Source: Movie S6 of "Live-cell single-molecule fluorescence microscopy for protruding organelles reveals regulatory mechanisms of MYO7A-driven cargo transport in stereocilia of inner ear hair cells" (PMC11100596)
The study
The authors use a dual-view light-sheet microscope (diSPIM) to image single motor-protein molecules in stereocilia, the F-actin protrusions of inner ear hair cells, in explanted vestibular epithelia from newborn mice, and ask how the myosin MYO7A behaves there.

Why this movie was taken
A P2 vestibular hair cell expresses HaloTag-MYO7A-ΔSH3-ΔM/F2, whose tail is truncated to remove autoinhibition of the motor. HaloTag is sparsely labelled with JFX554 dye (0.3 nM) so that single molecules can be seen as puncta; only a fraction of the protein is labelled. The display is greyscale and appears inverted (dark = fluorescence). Magenta circles were added by the authors to mark selected molecules. Single panel, single plane, one frame per second, 100 ms exposure, 0–119 s, 37°C. Scale bar 5 µm.

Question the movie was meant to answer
How do individual molecules of this truncated MYO7A behave over time in stereocilia?

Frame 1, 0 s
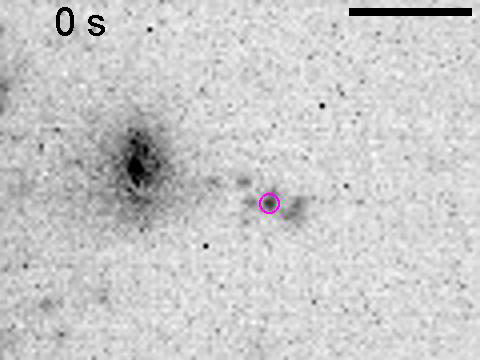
The hair cell of the newborn vestibular epithelium senses head movement with stereocilia, protrusions packed with parallel actin filaments whose barbed ends point to the tips. Tip links connect neighbouring stereocilia, and deflecting the bundle tensions them to open transduction channels. MYO7A, a barbed-end-directed myosin, is known to sit near the upper tip-link anchor, where it is thought to help tension the link. In other work, its tail folds back on the motor and holds it inactive until cargo or dimerization releases it. This construct lacks the SH3 and second MyTH4-FERM domains, so the motor should be freed from that inhibition. The experiment asks whether such molecules walk tipward, stay bound or detach.

At the start, the labelled protein is concentrated in a diffuse mass, probably the cell body or apical cytoplasm, while a few separate puncta lie out to one side, probably in stereocilia. The circled punctum, about 5–6 µm from the mass, is compact enough to be a molecule held on actin during the 100 ms exposure, since a freely diffusing one would blur. A broader signal just beyond it may be several molecules or one out of focus; isolated single-pixel specks are probably camera noise. One frame cannot distinguish a walking motor from a stationary one.

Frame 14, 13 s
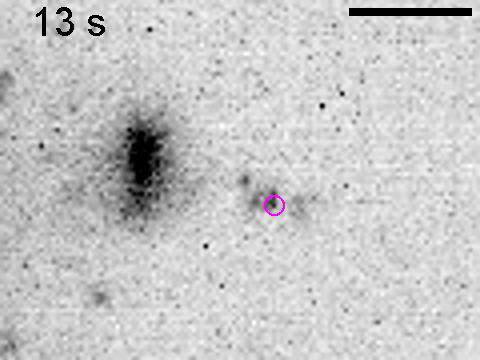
The circled MYO7A molecule stays bound to its stereocilium, probably on actin, without a resolved advance. It holds almost still through 9 s. The authors' circle then shifts about 0.2 µm away from the labelled mass, but by 13 s the punctum itself has moved less than 0.1 µm, and two neighbours nearer the mass have shifted by about as much. Slight movement of the bundle would therefore explain this as well as walking. In vitro, dimerized human MYO7A moves at only about 11 nm/s [PMC10982375], roughly 0.15 µm over this interval, so slow walking remains possible; the direction would be tipward if the mass lies at the bundle's base.

A faint punctum between the bundle and the mass is gone by 4 s, through detachment, bleaching or loss of focus. The mass elongates by 4 s and its signal is stronger by 11–13 s. With a fixed single plane, the cell probably shifted relative to the light sheet, though redistribution of protein is possible.

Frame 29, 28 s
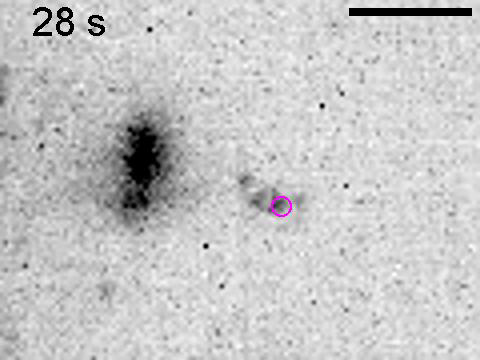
The circled MYO7A molecule is probably walking slowly along its stereocilium. It creeps in small increments until 23 s, then gains more by 26 s, when the cell also jostles slightly. At 28 s the mass and the proximal punctum are back in place, but the molecule keeps a net gain of about 0.25–0.3 µm. Its neighbours move less than 0.1 µm over the same time and it is closing on the distal signal, so bundle drift cannot explain most of this. In all it has gone roughly 0.4 µm in 28 s, about 13 nm/s and close to the in vitro speed of dimerized human MYO7A. Sustained one-way displacement favours an active motor over tethered jitter. The uneven pace could mean pauses or poor localization, and switching between overlapping molecules remains possible.

The other molecules staying put suggests that not all are walking, perhaps because some are anchored. Between the bundle and the mass, another punctum appears at 21 s and holds near one place until 23 s, probably a brief binding event.

The mass dims at 18 s, then recovers and fluctuates, so its earlier strengthening was probably focus or illumination, not protein accumulation.

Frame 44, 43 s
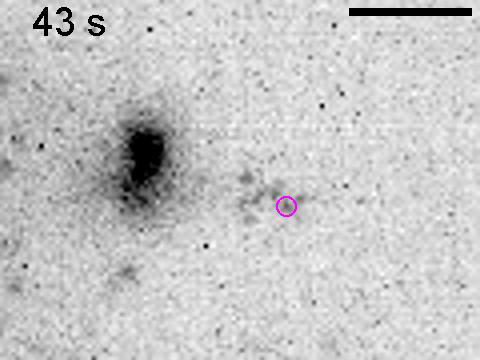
The circled MYO7A molecule remains bound, but its movement is less steady than before. It advances about 0.3 µm, nearly all by 30 s, reaches its farthest point near 35 s, then slips back gradually by about 0.25 µm between 36 and 40 s and partly recovers by 43 s. The net gain is about 0.2 µm, bringing the total to roughly 0.6–0.7 µm. The early burst is much faster than the average and exceeds the in vitro speed, so a switch to an overlapping molecule or localization error may contribute. Neither the proximal nor the distal signal shares the slip, so whole-bundle sway is a poor explanation; backward slippage on actin or a change of molecule fits better. The reading of sustained one-way motion is too strong for this interval, although the gap to the distal signal still narrows from about 0.9 to 0.6 µm.

Its neighbours turn over faster. An intermediate punctum fades by 36 s, another appears beside the proximal one at 38 s, and one lies nearer the mass only at 40 s. These are probably brief actin-binding events or molecules crossing the focal plane, though bleaching or blinking could contribute. The proximal punctum stays in place throughout, consistent with anchoring.

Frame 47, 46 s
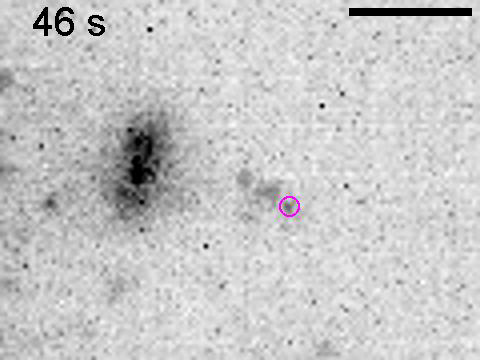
The circled MYO7A molecule stays bound to its stereocilium and resumes at most a small advance. It holds at 44 s, then its tracked position steps about 0.1 µm away from the mass by 45 s and stays there at 46 s. That is about one camera pixel, so a short walk after the pause is plausible but not resolved. The proximal punctum barely moves, which argues against whole-bundle drift. The total displacement is now roughly 0.8 µm.

Neighbouring molecules again turn over faster. The distal spot beside the circled molecule is lost by 44 s, through detachment, bleaching or defocus. The intermediate signal broadens by 46 s, perhaps as other molecules bind briefly or come into focus.

On the far side of the mass, compact puncta appear at positions about 1 µm apart at 45 and 46 s. If this is one particle, it moves far faster than the circled motor, suggesting diffusion or a vesicle; separate molecules are equally possible.

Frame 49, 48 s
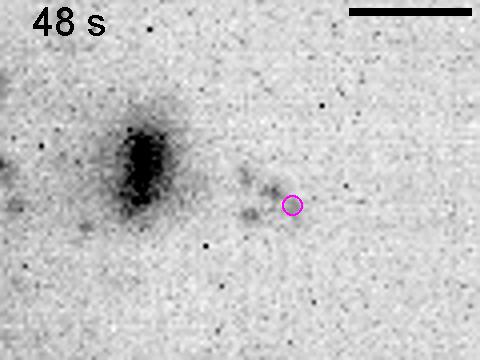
The circled MYO7A molecule probably stays bound through 47 s, but its hold is less certain by 48 s. Its signal is compact at 47 s, then pale and diffuse at 48 s. That could reflect a loosening attachment, defocus or a dim dye, so detachment is not established. The tracked position shifts only about 0.1 µm farther from the mass, and with so weak a spot this adds little evidence for walking.

Around it, other molecules keep exchanging or shifting focus. The intermediate signal, broad at 46 s, is compact by 48 s, and a faint neighbour nearer the mass becomes distinct. The proximal molecule weakens but stays in place, still consistent with anchoring.

Beyond the mass, one punctum appears to approach it, covering about 1.3 µm by 47 s and 0.4 µm by 48 s. This favours a single mobile particle over separate molecules. Its uneven speed, far above the circled motor's, suggests diffusion or vesicle transport, although the second spot present there at 48 s leaves the linking uncertain.

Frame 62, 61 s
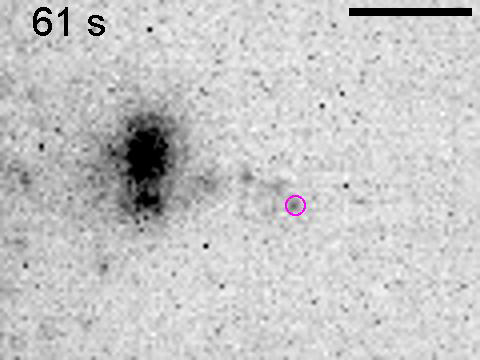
The circled MYO7A molecule remains bound but has largely stopped advancing. It is still pale at 50 s, shifts about 0.1 µm farther from the mass by 52 s, then holds position through 61 s. Because it becomes compact again in nearly the same place, the fading at 48 s was more likely defocus or blinking than detachment, although another molecule could have replaced it. Its total displacement is about 1 µm. This pause could mean a motor stalled under load, held by a binding partner or at the end of its track; the stereocilium tip cannot be seen here to decide.

The proximal molecule also persists throughout, which strengthens the case for anchoring. The lateral punctum, about 1.6 µm to its side and seen at 48 s, is still there at 53–54 s and faint afterwards, through release, bleaching or defocus. The intermediate signal fluctuates.

Across the mass, the moving punctum reaches its closest approach at 49 s, turns, and retraces nearly the same line for about 4 µm by 60 s, averaging roughly 0.4 µm/s with brief backward steps. It stays compact and traceable for more than 10 s, and its path is nearly straight. That fits a vesicle carried both ways along a cytoskeletal track better than free protein, although diffusion along a confined path remains possible.

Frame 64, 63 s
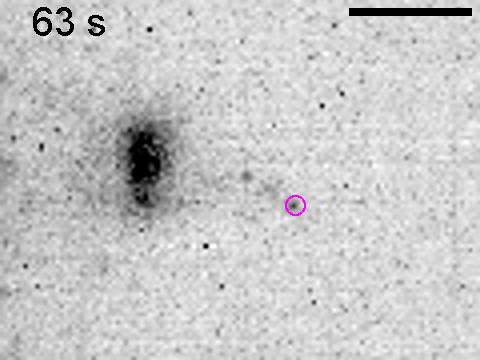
The circled MYO7A molecule stays bound and makes no measurable advance, extending its pause to about 11 s. It fades at 62 s, then becomes compact again in the same place at 63 s. The persistent punctum nearer the mass fades and sharpens with it, so a small focus shift of the bundle is more likely than two molecules releasing and rebinding together. This also favours defocus for the 48 s fading. A truncated motor free of autoinhibition could still be halted by load, a binding partner or the end of its track, and the pause alone does not separate these.

The diffuse signal between that neighbour and the mass weakens, and the mass itself dims at 63 s, again more likely focus than protein loss.

Across the mass, one punctum shifts outward about 0.8 µm by 62 s and is not clearly present at 63 s, while another below it holds its position and fades. If the first is one particle, its speed still suits diffusion or vesicle motion better than the circled motor's slow progress.

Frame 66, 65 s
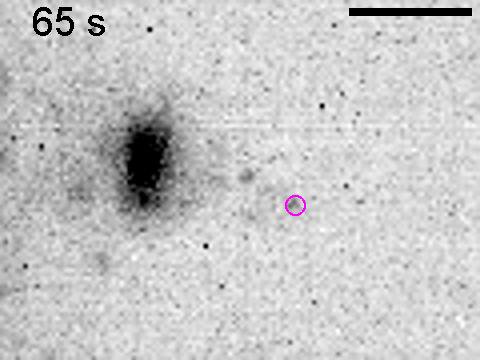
The circled MYO7A molecule stays bound and makes no measurable advance, so its pause now lasts about 13 s. It is compact at 64 s, then paler and broader at 65 s in the same place. Its proximal neighbour also dims moderately from 63 s and stays visible at both 64 and 65 s. A small shared focus shift could still explain this, but blinking, independent movement in depth or photon noise could dim each molecule separately. The persistence of both sites supports attachment, but cannot exclude one molecule replacing another.

The intermediate signal between them is lost at 64 s and barely returns at 65 s, consistent with brief binding or defocus. The mass brightens again over these 2 s, too quickly to suggest new protein and more likely a focus or illumination change. Across the mass, the lower punctum holds its position while a diffuse patch appears nearer the mass at 65 s, possibly mobile or out-of-focus protein; it cannot be linked to the earlier moving particle.

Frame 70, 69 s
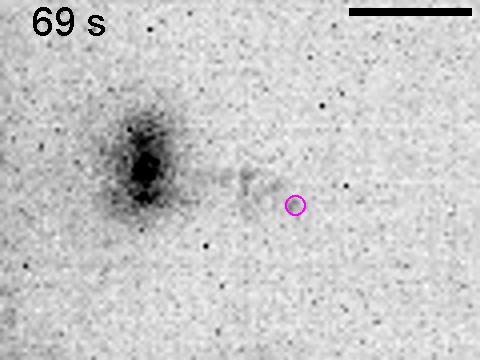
The circled MYO7A molecule stays bound without measurable advance, so its pause now lasts about 17 s. It is clear at 66 and 67 s and paler by 69 s, still in the same place. A motor that keeps its grip this long without stepping fits tethering, a stall under load or the end of its track better than free walking, though a replacement molecule cannot be excluded.

Between it and the mass, MYO7A signal becomes more extended. The neighbour is compact through 67 s, then blurs, and by 69 s faint patches form a broken line from the mass almost to the circled molecule. These may be molecules briefly binding or diffusing within stereocilia. The mass dims at 69 s as this line appears, so a uniform illumination change is unlikely; a focus shift could explain both.

Across the mass, the lower punctum fades by 67 s, while another appears close to the mass only at 67 s, consistent with brief residence or passage through focus.

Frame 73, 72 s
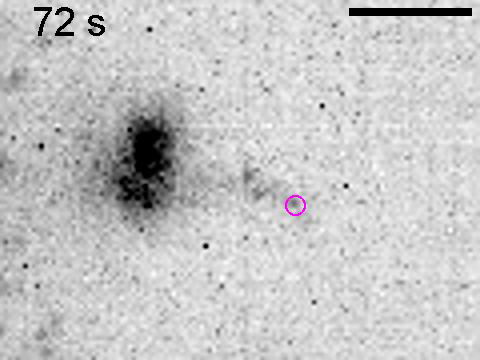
The circled MYO7A molecule stays bound with no measurable advance, bringing its pause to about 20 s. It is faint at 70 s, sharp at 71 s and paler again at 72 s, all at the same site. That fits a dye fluctuating in brightness or depth on a held motor, although rapid replacement at a preferred binding site would look similar. Removing autoinhibition evidently does not guarantee continuous walking.

The neighbour nearer the mass also persists, but the MYO7A signal between the two changes each second. It is patchy about 1 µm short of the circled molecule at 70 s, reaches almost to it at 71 s, and lies farther back at 72 s. This back-and-forth favours diffusion or brief binding by several molecules over one motor walking tipward.

The mass strengthens from 71 s and divides into a dense core and a weaker lobe by 72 s. Cytoplasmic protein could redistribute this fast, but cell movement through the light sheet is probably simpler.

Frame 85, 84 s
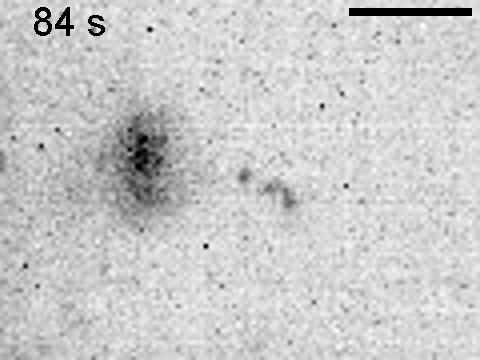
The circled MYO7A molecule stays bound without measurable advance, so its pause reaches about 28 s before the authors' track ends after 80 s. It is compact at 74 and 76 s and pale from 78 to 82 s, but at 83 s a compact punctum is back within about 0.05 µm of the site. The end of the track therefore need not mark lasting loss of the molecule; blinking, defocus or replacement at a preferred site would fit. At 84 s the punctum lies about 0.2 µm nearer the mass, and the proximal molecule shifts back by the same amount while the mass also moves. This is shared bundle motion, not a backward-walking motor.

The intermediate signal becomes a distinct spot by 76 s and recurs within about 0.3–0.4 µm, roughly 1 µm short of the circled site, through 82 s. That suggests one or more molecules held on actin, so diffusion no longer explains all the signal there.

The mass strengthens, then fades sharply by 84 s while the puncta sharpen, which fits cell movement through the light sheet better than protein loss.

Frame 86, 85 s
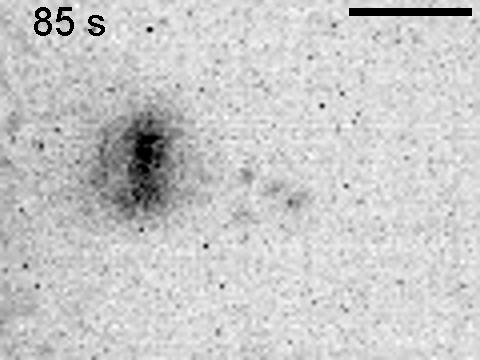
The MYO7A molecules in the stereocilia probably stay bound while the hair cell shifts slightly. All three puncta pale and blur together at 85 s as the mass strengthens, reversing the change at 84 s, which again favours cell movement through the light sheet over release or protein redistribution.

The proximal and intermediate molecules each move about 0.1 µm away from the mass, and the mass's core shifts in about the same direction. The distal molecule moves about 0.2 µm, recovering much of the earlier setback near the formerly circled site. The shared part is probably bundle motion, and the remainder is about one camera pixel, so neither the retreat nor this recovery is good evidence of motor stepping.

A faint, diffuse patch appears about 1.5 µm to the side of the proximal molecule, perhaps MYO7A diffusing or out of focus in another stereocilium. A weak arc beyond the mass's core may be the cell's edge coming into the sheet.

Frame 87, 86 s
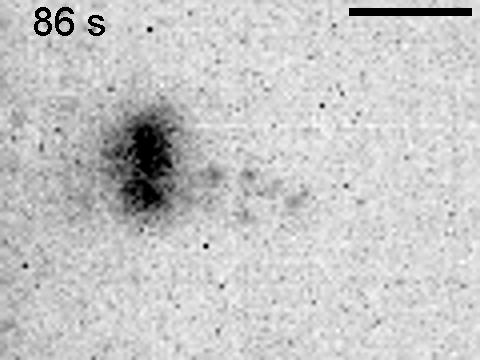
The MYO7A molecules in the stereocilia mostly hold their positions while the hair cell probably keeps shifting through the light sheet. The mass strengthens again and resolves into two dense lobes within 1 s, too fast for new protein, although redistribution cannot be excluded. The arc beside it is no longer distinct, so reading it as the cell's edge is now less secure.

The proximal molecule stays put, the distal one pales without a measurable shift, and the intermediate one nearly fades. Because they do not all dim alike, blinking, release or differences in depth may add to the focus change. The patch to the side of the proximal molecule persists at its site, slightly more compact, which favours MYO7A held in another stereocilium over free diffusion.

A new diffuse patch lies about 1.4 µm from the proximal molecule, toward the mass. It could be protein entering the bundle, briefly binding or coming into focus; one frame shows no direction of travel.

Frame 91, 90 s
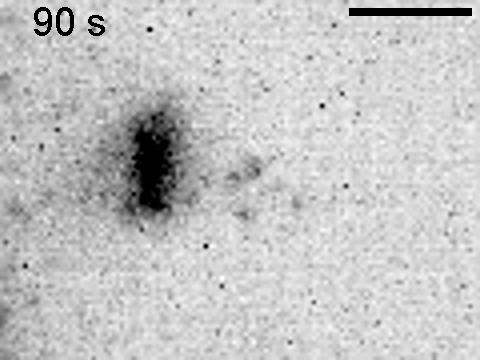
The MYO7A molecules at the lateral and distal sites probably remain bound, while protein nearer the mass exchanges or moves faster. The lateral punctum recurs at one site through 90 s and becomes more compact, strengthening the case for attachment in another stereocilium. The distal signal pales at 88 and 89 s, then returns within about 0.1 µm, so dye fluctuation or focus is likelier than walking.

The patch near the mass is not distinct at 87 and 88 s. Signal at 89 and 90 s lies closer to the proximal molecule, about 0.7–0.8 µm beyond the patch's place at 86 s. One particle covering that in 4 s would average about 0.2 µm/s, roughly tenfold faster than the circled motor's early advance. With the gap, diffusion or a different molecule binding is more plausible than a walk. The proximal signal lengthens at 90 s, perhaps because a second molecule has joined it.

The mass's two lobes merge again, so they were probably passing optical sections of the cell rather than stable compartments.

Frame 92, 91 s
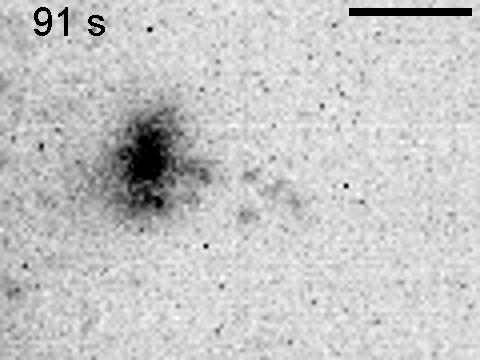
MYO7A near the proximal and intermediate sites exchanges or changes focus within 1 s, while the lateral and distal molecules probably stay bound. The companion signal beside the proximal molecule is lost, so any joining there at 90 s was brief. The remaining spot is paler but lies back at the proximal molecule's usual site. The displaced, lengthened signal at 90 s was therefore probably an overlapping molecule or brief sway, not a step. The lateral punctum broadens in place, and the distal one blurs while intermediate signal reappears about 0.8 µm nearer the mass, at a site that has repeatedly gained and lost protein.

A patch strengthens about 2 µm from the proximal spot, joined to the mass by diffuse signal. It was already faint near there at 90 s, so it need not be the lost companion returning. It may be protein entering the bundle or cytoplasm coming into focus. The mass splits again into a core and weaker lobe, supporting shifting optical sections.

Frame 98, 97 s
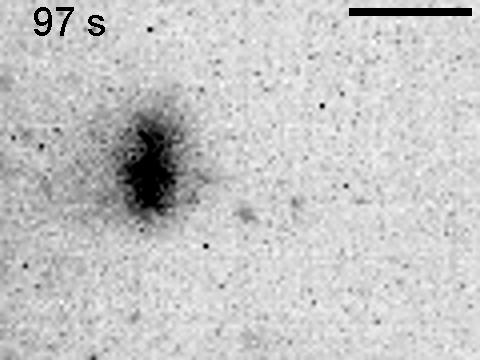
The MYO7A molecules at the lateral and distal sites probably stay bound, while the proximal molecule is lost. Both persistent puncta keep within about 0.1 µm of their places, roughly 2 µm apart, as their brightness fluctuates. At the circled motor's early pace, 6 s would bring only about 0.1 µm of travel, so this interval alone cannot exclude slow walking. But the distal molecule has made no clear advance since 86 s, which favours a held motor. The retained first MyTH4-FERM domain could help tether it; in other work this domain binds SANS, a tip-link complex protein [PMC5493754].

The proximal signal is still distinct at 92 s, gone at 93 s and does not return. It had marked nearly the same site since the movie began, about 92 s with few interruptions, longer than any other signal so far. Loss in one step while its neighbours persist suits bleaching or release of a single anchored molecule better than bundle-wide defocus, although earlier replacement cannot be excluded. The patch beside the mass fades by 92 s, and intermediate signal recurs only at 93 and faintly at 95 s, consistent with brief binding.

The mass consolidates and strengthens by 96–97 s without matching gains in the puncta, so the cell is probably still shifting through the sheet.

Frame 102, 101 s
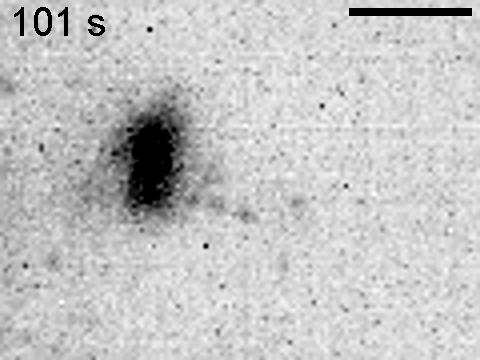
MYO7A probably enters or transiently binds near the base of the bundle, while the lateral and distal molecules stay held on their stereocilia. Signal appears beside the mass at 99 s, a compact spot lies about 0.7 µm farther out at 100 s, and another about 0.3–0.4 µm beyond that at 101 s. One particle would average roughly 0.5 µm/s, over twentyfold faster than the circled motor's early advance, so diffusion, vesicle movement or successive binding by separate molecules fits better than walking. Signal is also back beside the mass at 101 s, so more than one molecule is probably involved.

The lateral and distal molecules keep within about 0.1 µm of their places, strengthening the case for holding, though 4 s is too short to exclude slow steps.

The mass's core fills in on one side by 98 s and is denser by 101 s, without a matching shift of the puncta. That argues against sideways movement of the whole cell; a change in depth or tilt, or cytoplasmic redistribution, remains possible.

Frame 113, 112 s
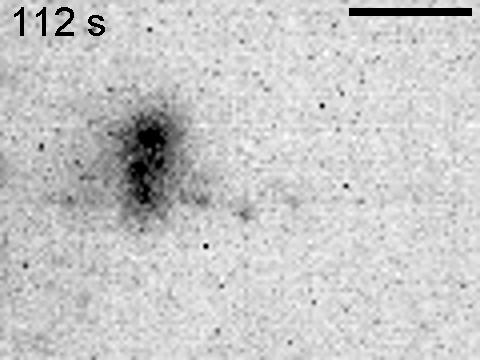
The lateral and distal MYO7A molecules most likely stay held on their stereocilia. Both keep recurring within about 0.2 µm of their sites, although the distal one is compact and strong only at 107 s and faint by 112 s. At the circled motor's early pace, a walker would have gained roughly 0.3–0.4 µm since 90 s, so the lack of advance now counts against steady walking. Repeated replacement at preferred binding sites remains possible. The lateral signal lengthens at 108 s, then for 1 s at 111 s becomes compact and about twice as strong before returning to its usual level. Each change is brief, so a second molecule may bind there transiently, although dye fluctuation could also contribute.

Nearer the mass, signal holds at the 101 s site through 103 s, lies about 0.8 µm closer to the mass by 105 s, then shifts outward and back again by 110 s. This weakens the earlier suggestion of protein entering the bundle and favours diffusion or successive brief binding.

The mass gains a dense lower lobe by 110 s, then dims and breaks up by 112 s while the lateral punctum remains distinct. That again suggests cell movement through the light sheet rather than protein loss.

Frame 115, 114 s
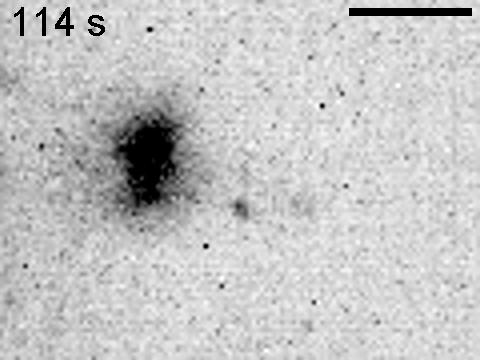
The lateral MYO7A molecule probably stays bound to its stereocilium, while the distal site is less secure. The lateral punctum holds its place at 113 s, then at 114 s is stronger and elongated, with its centre about 0.3 µm away and slightly nearer the mass. The distal signal moves about 0.3–0.4 µm the other way over 2 s and becomes broad and pale. That pace is roughly tenfold faster than the circled motor's early advance. Because the two sites separate, a simple shared bundle shift cannot explain both. A second molecule binding nearby, or independent sway of the stereocilia, is likelier than fast walking, and the blurred distal spot may be a looser or out-of-focus molecule.

Beside the mass, the patch fades at 113 s and is lost by 114 s, consistent with brief binding or diffusion.

The mass, broken up at 112 s, fills in densely by 114 s, again too fast for new protein and more likely cell movement through the light sheet.

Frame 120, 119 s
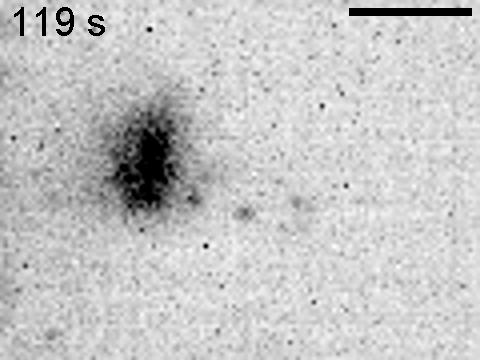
Three kinds of MYO7A behaviour are still visible as the movie ends: long residence, brief binding, and rapid turnover near the mass. The lateral molecule sharpens at 115 s, then from 116 s keeps within about 0.1 µm of its usual site. The distal one firms up by 117 s about 0.2–0.3 µm nearer the mass than at 114 s. Both excursions at 114 s have therefore largely reversed, so sway or overlapping molecules explains them better than stepping, and the distal site is more secure than I suggested.

Between the distal site and the mass, a punctum appears at 115 s, stays within about 0.3 µm through 118 s and is gone at 119 s. This is probably a brief actin-binding event, though bleaching or defocus could end it. Signal beside the mass flickers among neighbouring spots without steady outward travel.

Across the movie, only the circled molecule made a plausible slow advance before pausing. Removing autoinhibition may permit walking, but evidently does not ensure it.

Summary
MYO7A, a barbed-end-directed actin motor, was followed as sparse single molecules in hair-cell stereocilia, with its tail truncated to remove autoinhibition. At 0 s the circled molecule lies 5–6 µm from a labelled mass, probably the cell body. It barely moves for 13 s, then advances unevenly to about 1 µm from its start by 48–52 s, with a backward slip between 36 and 40 s. It then holds until the authors' track ends after 80 s. A punctum is back at that site at 83 s and recurs there to 119 s, so the end of the track need not mark loss of the molecule.

Other molecules behave differently. A proximal site stays occupied for about 92 s, then goes blank in one step. A lateral site is seen briefly around 48–54 s and held or repeatedly refilled from 86 to 119 s. Signal between bundle and mass turns over within seconds: only about 6% of these puncta are found again 1 s later, against about two thirds in the bundle. With the same detection, freely diffusing HaloTag gives about 16% and HaloTag-actin 63%. Across the mass, one compact punctum approaches and retreats along the same line at about 0.4–0.7 µm/s between 45 and 60 s, probably a vesicle. The mass's rapid changes more likely reflect the cell shifting through the light sheet than protein movement; its signal also rises by about half overall, for reasons the movie does not show.

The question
Partly answered. The circled molecule probably walks slowly, about 20 nm/s on average over 0–48 s, then pauses. Dimerized human MYO7A moves at about 11 nm/s in vitro [PMC10982375], so the pace is plausible. Its separation from the proximal site grows from roughly 1.3 to 2.2 µm, so shared drift alone cannot explain the advance. Other molecules stay put or bind briefly, so freeing the motor does not make every molecule walk continuously.

Two limits remain. Signal already lay within about 0.2 µm of the eventual stopping place at 0 s, and part of the advance came in a fast burst near 28–30 s, so the track could have switched molecules. One tracked molecule, no visible tips and no full-length wild-type control also leave the direction along actin and the effect of truncation unproven.

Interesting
1. The circled molecule stops near where a broad distal signal lay at 0 s, and that site stays occupied, with flickering, from about 50 to 119 s. This could be a retention site, such as a tip-link anchor or stereocilium tip. Moderate confidence in occupancy, low in identity. Test: co-image a tip-link anchor protein and actin, with drift correction.

2. The lateral site is occupied at 48 s, not distinct at 72 s, and occupied at 91 and 119 s; at 111 and 115 s its signal roughly doubles for 1 s. Molecules may replace or briefly join one another at a preferred site, or one may blink or leave focus. Low to moderate confidence. Test: two-colour sparse labelling and volumetric imaging.

3. The advance pauses and once reverses by about 0.25 µm over 4–5 s, and neither the proximal nor the distal signal shares this. Load, tethering by the retained first MyTH4-FERM domain, or slippage could cause it, but a switch of molecule or independent sway of one stereocilium is also possible. Low confidence. Test: faster imaging with fiducials, mutants lacking that domain, and tip-link cutting.

